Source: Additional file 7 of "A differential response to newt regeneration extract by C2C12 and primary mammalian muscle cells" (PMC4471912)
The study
The authors prepare protein extract from early regenerating newt forelimbs and test what it does to cultured mouse muscle cells, both the C2C12 line and primary cells. Myoblasts are single muscle precursor cells; myotubes are multinucleated cells formed by their fusion.

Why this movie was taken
It follows living C2C12 cells after injection of a myotube. Cells were differentiated for 3 days, filtered to remove most myoblasts, replated on collagen-coated plates (to limit migration) and microinjected the next day with newt extract plus a GFP plasmid as tracer; the medium after injection was growth medium with 10 % serum. The frames are a single greyscale transmitted-light view; no GFP colour is visible. White arrows mark the injected myotube being followed, which appeared to have 3-4 nuclei at the start. Neighbouring cells are not identified. Live imaging began 48 h after injection; the interval is given as 15 min in the text but 20 min in a related caption. No clock or scale bar is visible in the frames seen; the clip's exact start time is not stated.

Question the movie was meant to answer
What happens over time to the shape and organisation of a multinucleated C2C12 myotube injected with newt extract?

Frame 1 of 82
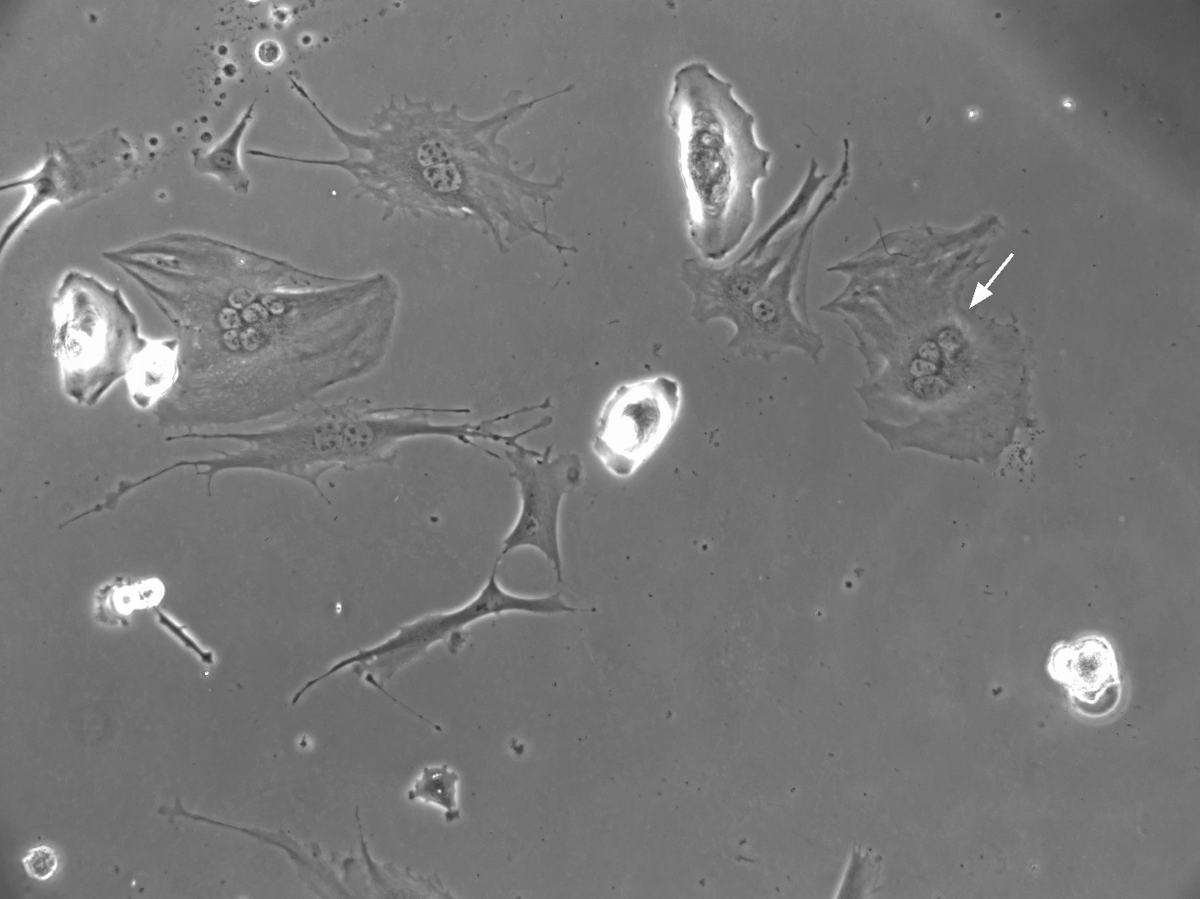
Skeletal muscle forms when myoblasts leave the cell cycle and fuse, so a myotube is a syncytium: several nuclei share one cytoplasm, membrane and cytoskeleton. In mammals this state is normally stable. The nuclei stay out of the cycle, held there by Rb, p21 and related factors, whereas newt muscle can break up into proliferating mononucleate cells during limb regeneration. The experiment asks whether proteins from the regenerating newt limb can loosen that state in a mouse myotube, for instance by making it change shape, split or shed cells.

At the start, the injected myotube is intact and well attached. Four nuclei, with visible nucleoli, sit packed in one cluster with granular cytoplasm around them, and no membrane is visible between them. The cell is not a long, bipolar tube but a broad, thin sheet with pointed, probably adherent corners. That spreading may reflect replating and 10% serum as much as extract, since an unmarked neighbour with about six or seven clustered nuclei is similarly flat. Nearby are slender cells with one or two visible nuclei, possibly unfused myoblasts or small myotubes, and rounded, phase-bright cells that are poorly spread, perhaps stressed, dying or dividing. Any separation must therefore be distinguished from a neighbour crawling past or touching the myotube.

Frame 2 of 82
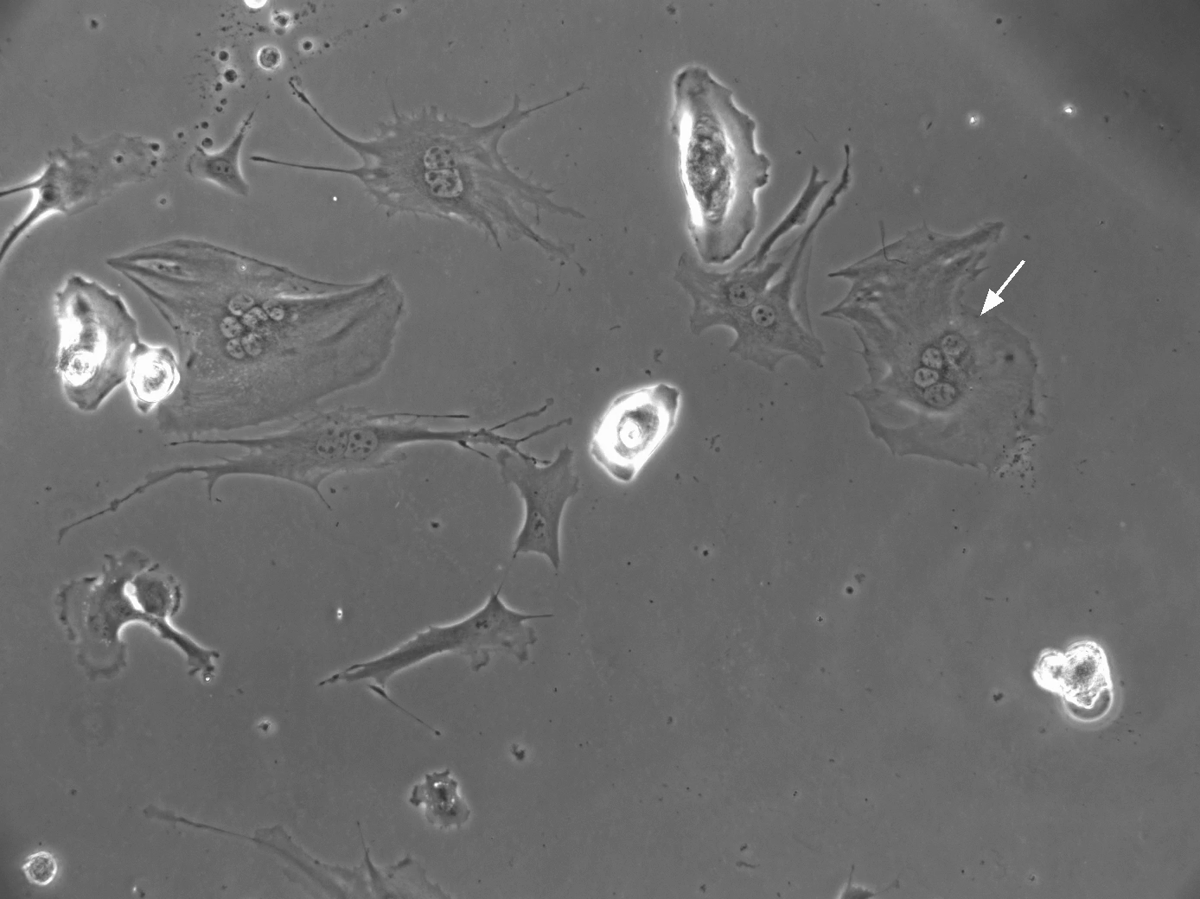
The injected myotube holds its syncytial organisation over this interval. Its four nuclei remain in one tight cluster with no visible boundary forming between them, and its outline changes only by minor adjustments at the edge. The unmarked myotube with six or seven nuclei is equally stable, so neither cell shows any sign of splitting.

The quick changes come from smaller cells. A phase-bright doublet below that neighbour flattens into broad, ruffled lamellae on either side of a bright cleft, while keeping its slender process. Probably these are two daughters respreading after division, as actin-driven protrusion and new adhesions restore contact with the collagen. Division itself was not seen, so one rounded cell re-attaching is also possible. Either way, this bright, rounded cell was alive rather than dying. A slender cell nearby withdraws its trailing tip and builds a ruffled lamella at the other end, so collagen has not stopped small cells from moving, and they could still reach the myotube.

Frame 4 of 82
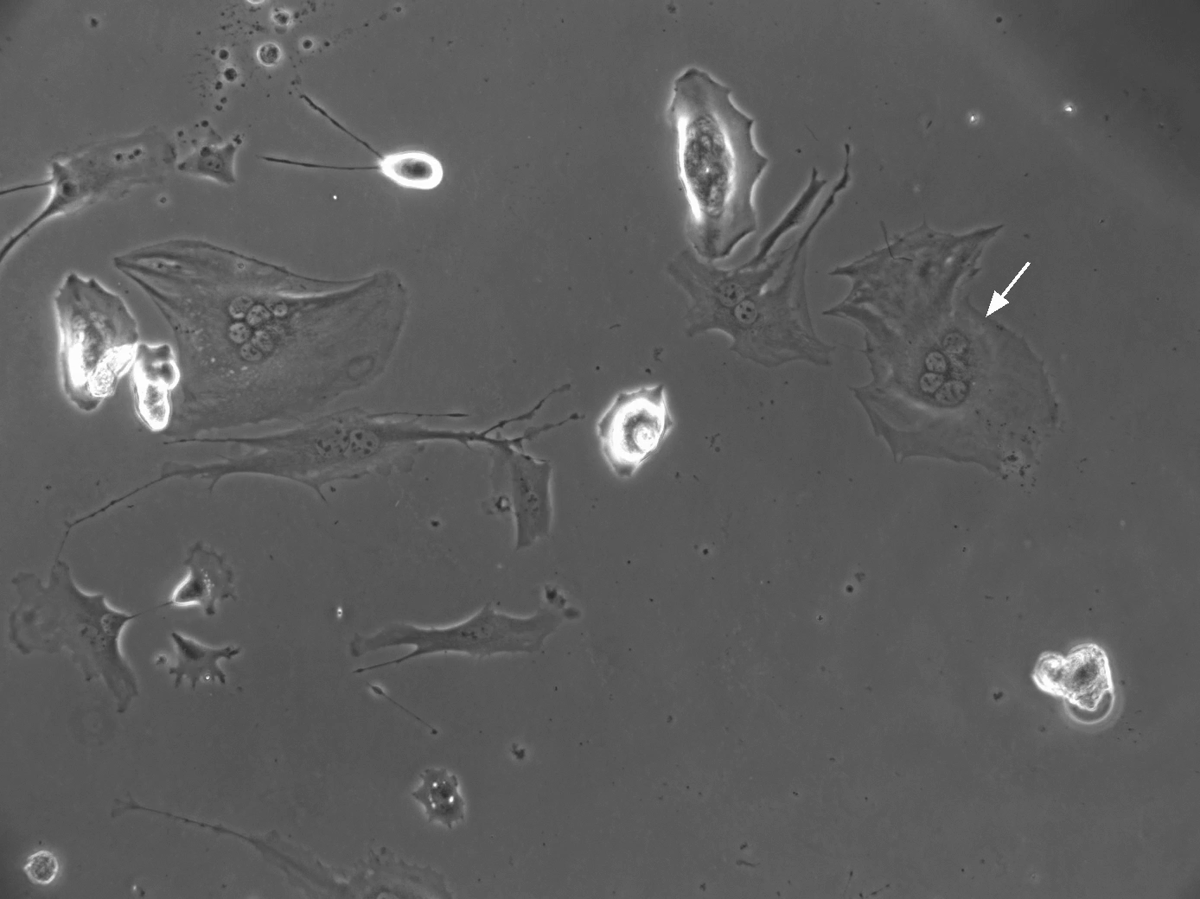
The injected myotube remains a syncytium: its four nuclei stay clustered while the edge farthest from the slender neighbours advances slightly. Its upper, pointed lobe now looks narrower and more distinct from the nucleus-containing sheet, but whether it is part of the myotube or an overlapping cell is unclear.

The sharpest change is in an unmarked, spread cell above the large myotube, which held two adjacent nuclei with separate outlines at frame 2. At frame 3 its spiky margin draws in and both nuclear outlines give way to irregular dark clumps, as condensing chromosomes would; by frame 4 it is a compact, phase-bright body tethered by two thin processes, with a dark mass inside. Adhesions have probably released while cortical actomyosin contracted. Mitotic rounding is the likeliest reading, with both nuclei entering together; stress or early death remain possible until daughters appear. Rounding can therefore be rapid even in a cell with no known injection, and perhaps in one with two nuclei.

The former doublet resolves into two respreading bodies joined by a thread, which fits recent daughters, plus a small piece cut off with the old process, perhaps an anucleate fragment.

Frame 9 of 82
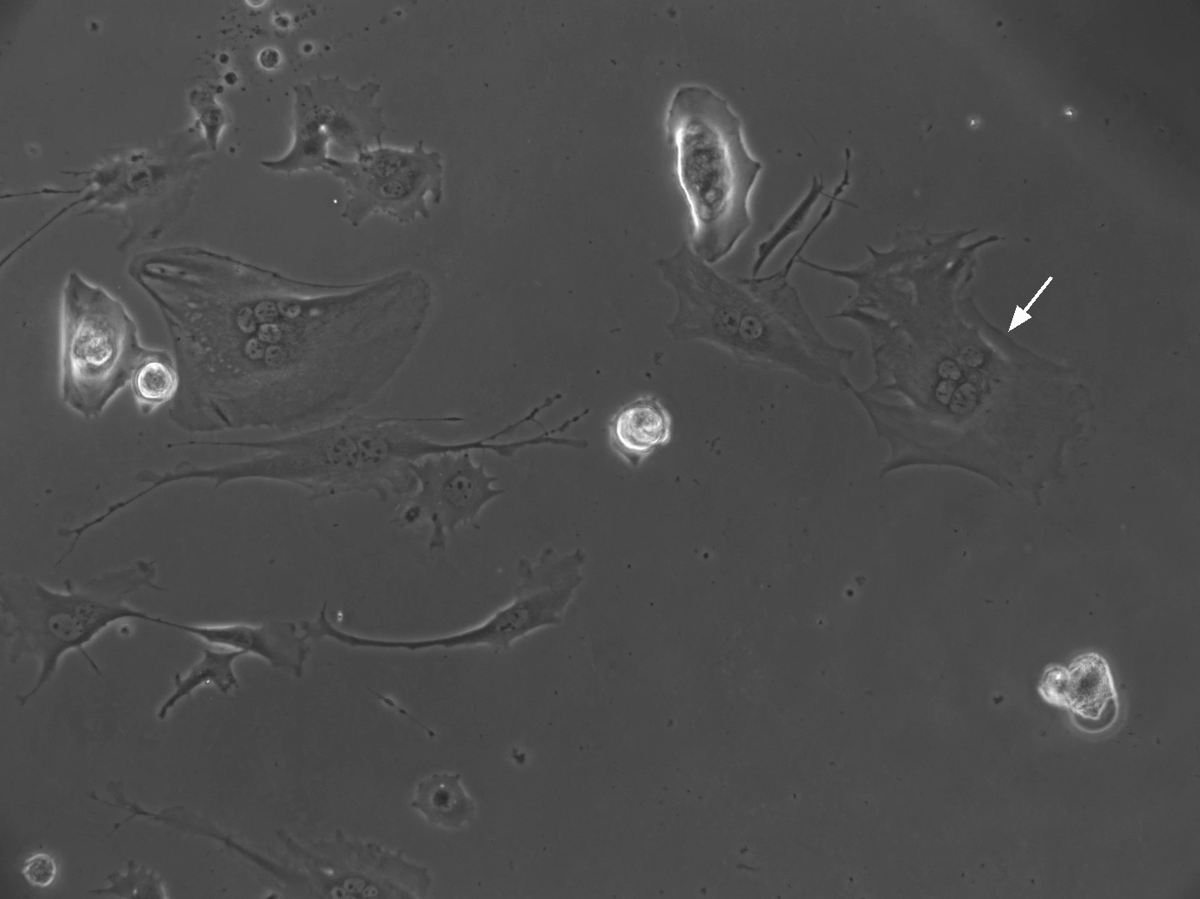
The injected myotube keeps its shared cytoplasm and four clustered nuclei while its cytoskeleton continues to remodel. Its thin sheet advances on the side away from the slender cells, while the margin beside the arrow becomes more concave below the spiky lobe. No boundary forms between the nuclei, so this is reshaping, not splitting. The binucleate neighbour, its two nuclei side by side with clear nucleoli, extends to the myotube's edge and leaves behind slender processes, one now apparently detached. The outlines still look separate, so contact here is not evidence of fusion.

The cell that rounded above the large unmarked myotube divides: it becomes two bright bodies by frame 6, then two flat cells, each rebuilding adhesions and lamellae. That settles its rounding as mitotic. Because two separate nuclei were visible until just before it rounded, a binucleate cell here has passed through one shared mitosis and one cleavage. It was unmarked, so entry of a multinucleate cell into division is possible without known injection, although its differentiation state is unknown. The large myotube itself stays intact.

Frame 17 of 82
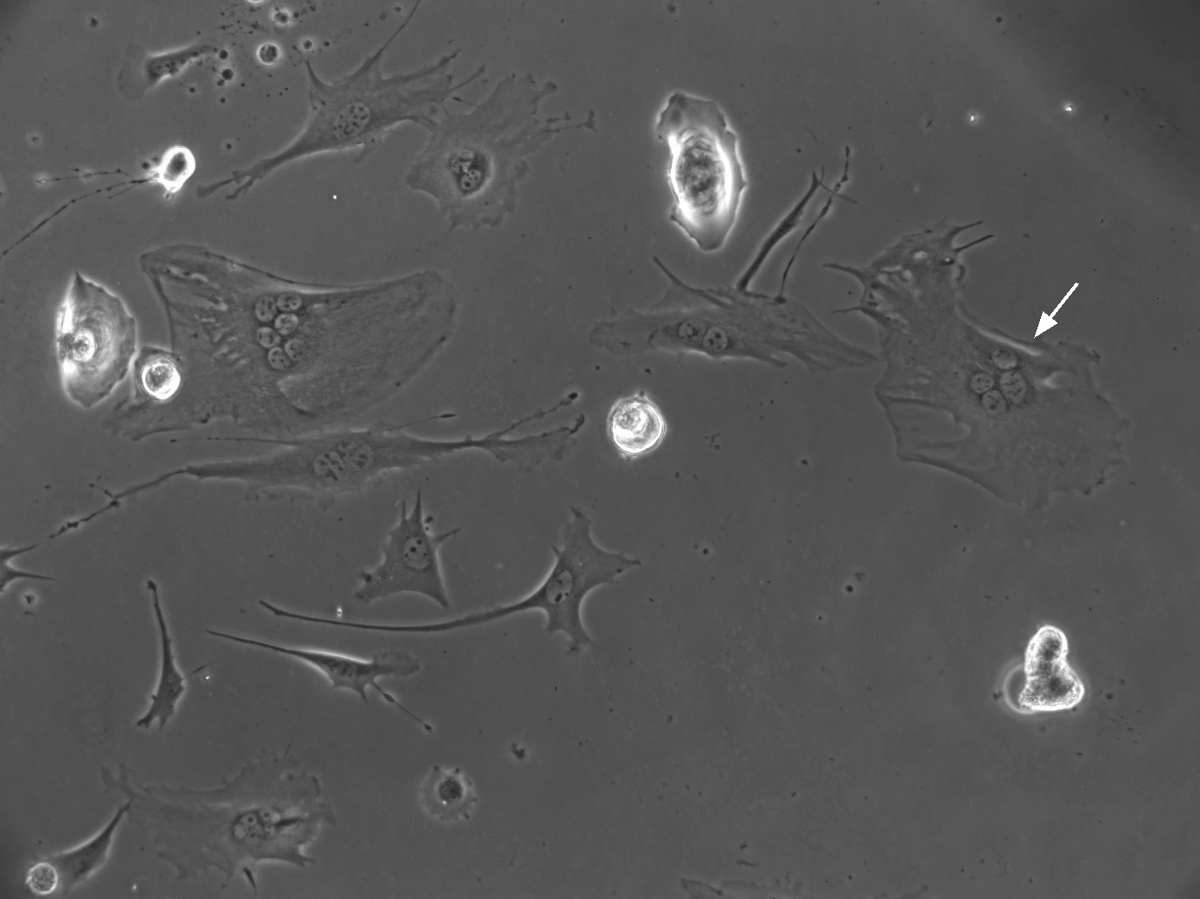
The injected myotube is now migrating as one polarised syncytium. Its broad, scalloped lamella advances away from the binucleate neighbour, and the four nuclei travel with it, slightly looser than before but with no boundary between them. Their shared displacement suggests coupling to the same cytoskeleton. The spiky lobe on the other side shrinks in, yet its cytoplasm looks continuous with the nuclear sheet, so it is probably part of this cell, perhaps its trailing end. The thickened, concave margin by the arrow suggests tension. Serum alone could drive such motility, so it cannot be credited to the extract.

The neighbour's tip still abuts the myotube without visible fusion. The large unmarked myotube rearranges its nuclei but remains whole.

The small piece cut off with the former doublet's old process crawls away as an elongated body. No nucleus is clear in it, so it may be a motile anucleate fragment: actin-driven crawling does not require a nucleus. Above the unmarked myotube, another spread cell, with one visible nucleus, elongates, then rounds abruptly between frames 16 and 17, leaving retraction fibres; mitotic entry is plausible, but no division is visible yet.

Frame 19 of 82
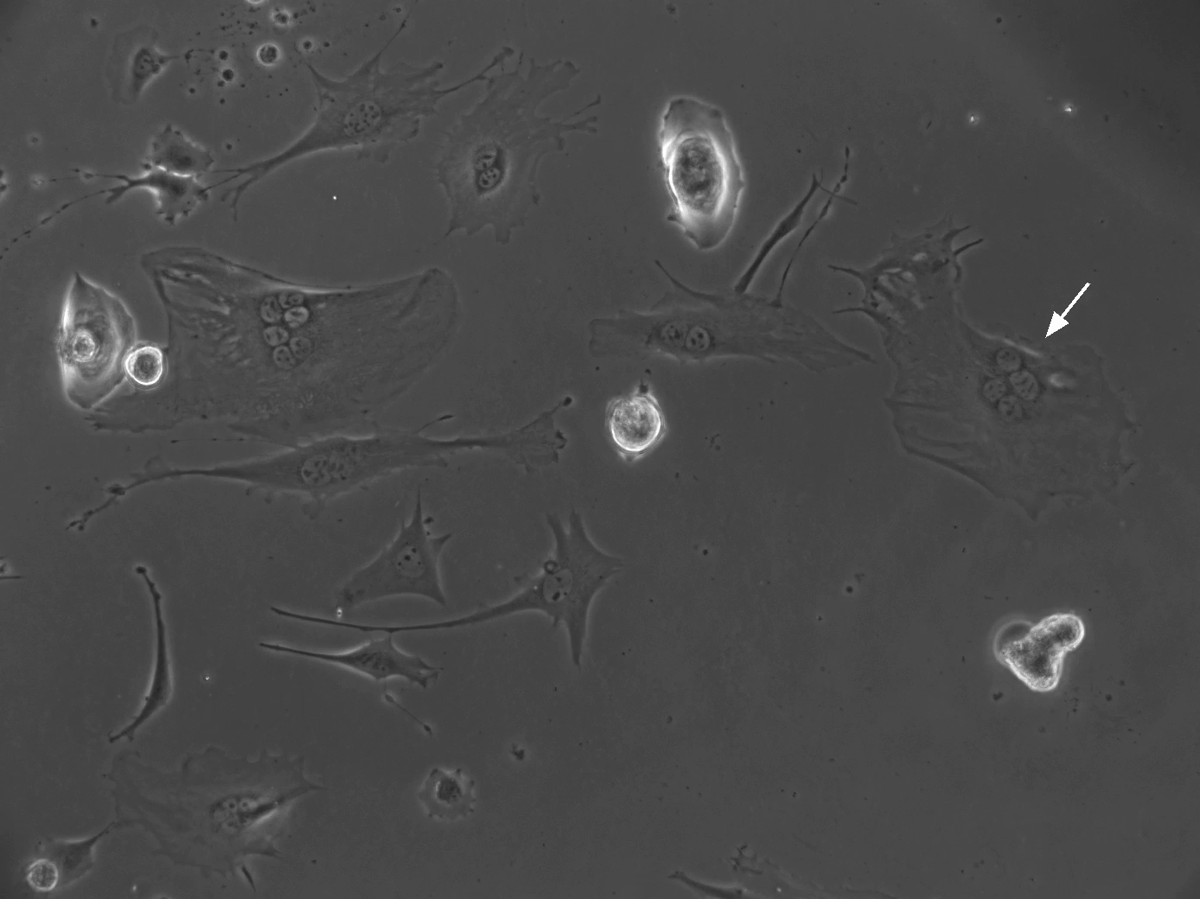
The cell above the large unmarked myotube completes division, confirming that its abrupt rounding was mitotic. Its single bright body becomes two by frame 18, and one frame later both daughters have spread ruffled lamellae on either side of a bright cleft. At the stated intervals this takes about 30–40 min. Retained slender processes probably gave the daughters adhesive footholds from which to respread. The same geometry appeared in the doublet of frame 2, so this supports division as its origin, though not the origin of its third piece.

The injected myotube keeps migrating without splitting. Its four nuclei and advancing lamella shift together, while its rear edge draws slightly away from the neighbour's tip, again with no sign of fusion.

A small elongated cell below leaves its thin trailing process on the collagen, probably because adhesion there outlasted the tether. Cells that are not marked as injected can therefore shed fragments too, so any shedding by the myotube would need to include a nucleus to suggest cellularisation.

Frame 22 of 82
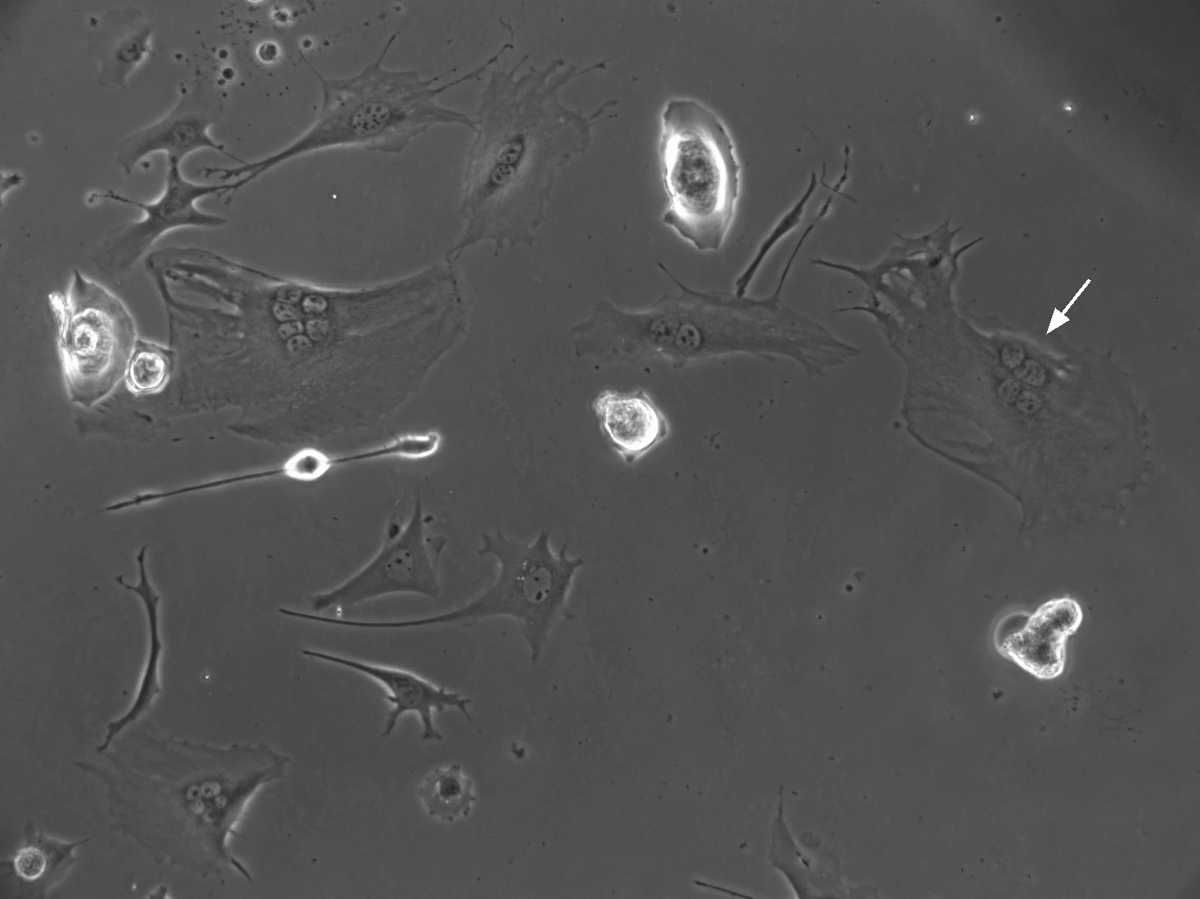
Another unmarked cell, the long spindle below the large myotube, abruptly loses its spread shape. It is flat in frame 20, drawn into a bright, narrow strand one frame later, then a compact bead between two thin processes, with a second bright swelling where its far lamella collapsed. Until shortly before this, it held two nuclei pressed together with a boundary between them, and their outlines were already fading by frame 20. Adhesion release and cortical contraction probably gather the cytoplasm around both. The earlier divisions make mitotic entry the likeliest reading, and if so both nuclei have entered together; no daughters are visible, so stress or death remains possible.

The recent daughters spread apart and extend separate processes, and the lower one has withdrawn most of its long fibre.

The injected myotube stays a four-nucleus syncytium. Its rear edge retracts farther from the binucleate neighbour's tip, leaving a clear gap, so that contact did not lead to fusion. Meanwhile its spiky lobe extends a process outward, so this end is still actively protruding, not simply a passive trailing tail as I suggested.

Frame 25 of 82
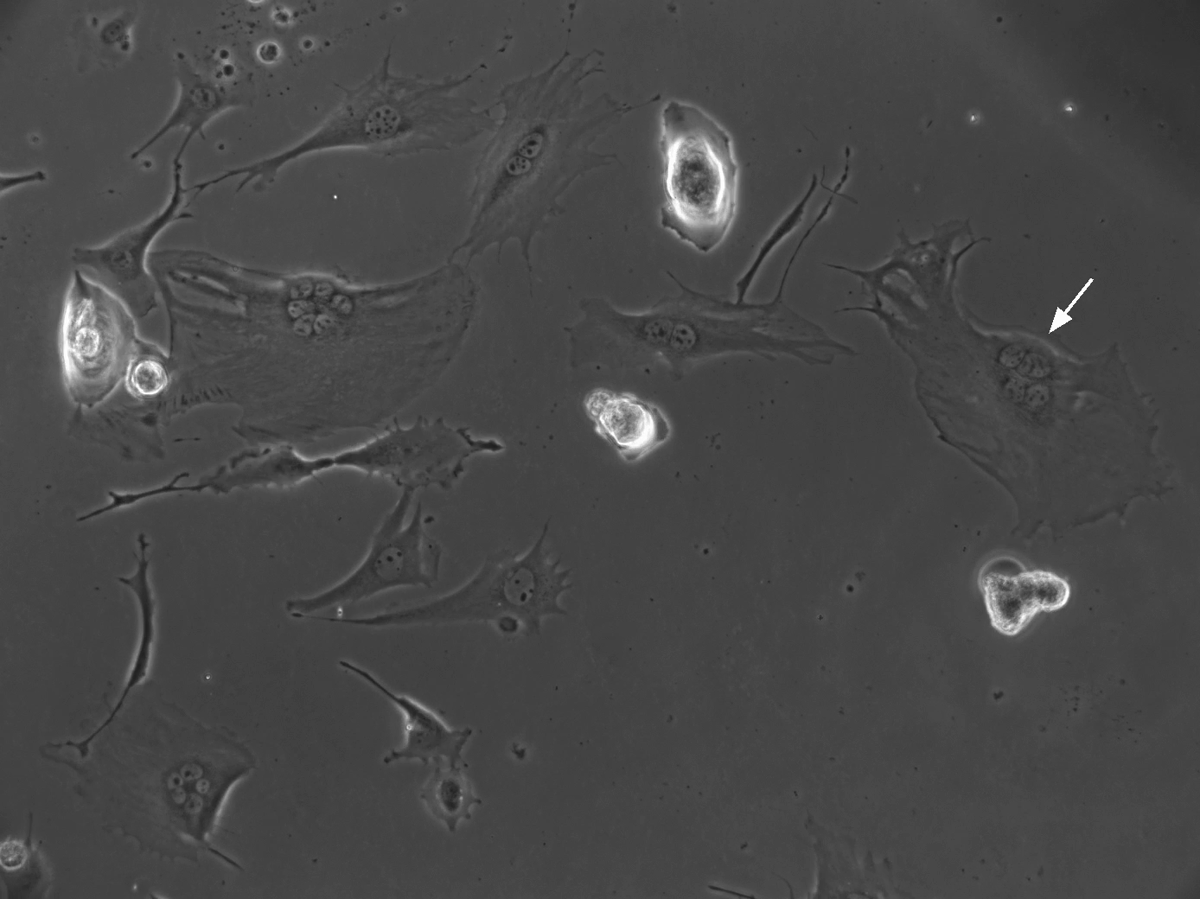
The unmarked spindle cell completes division, so its collapse into a bead was mitotic rounding rather than stress or death. The bead stretches and narrows at its middle by frame 23, one end then flattens while the rest stays bright, and by frame 25 two flat bodies lie end to end, joined by a narrow bridge. Cytokinesis has probably pinched the cortex with an actomyosin ring, leaving the link to be cut later. The daughters respread along the mother's old processes, as in the earlier divisions. This mother had two nuclei, as did the first cell seen to divide, so cycling in the serum-rich medium is not confined to mononucleate cells.

The injected myotube does not enter this programme. It stays flat, keeps four interphase-looking nuclei in a slightly tighter group, and continues advancing its lamella while its rear edge follows.

The large unmarked myotube gathers its nuclei into a rosette of about seven or eight, probably by microtubule motors, so nuclear rearrangement alone does not indicate an extract effect or splitting.

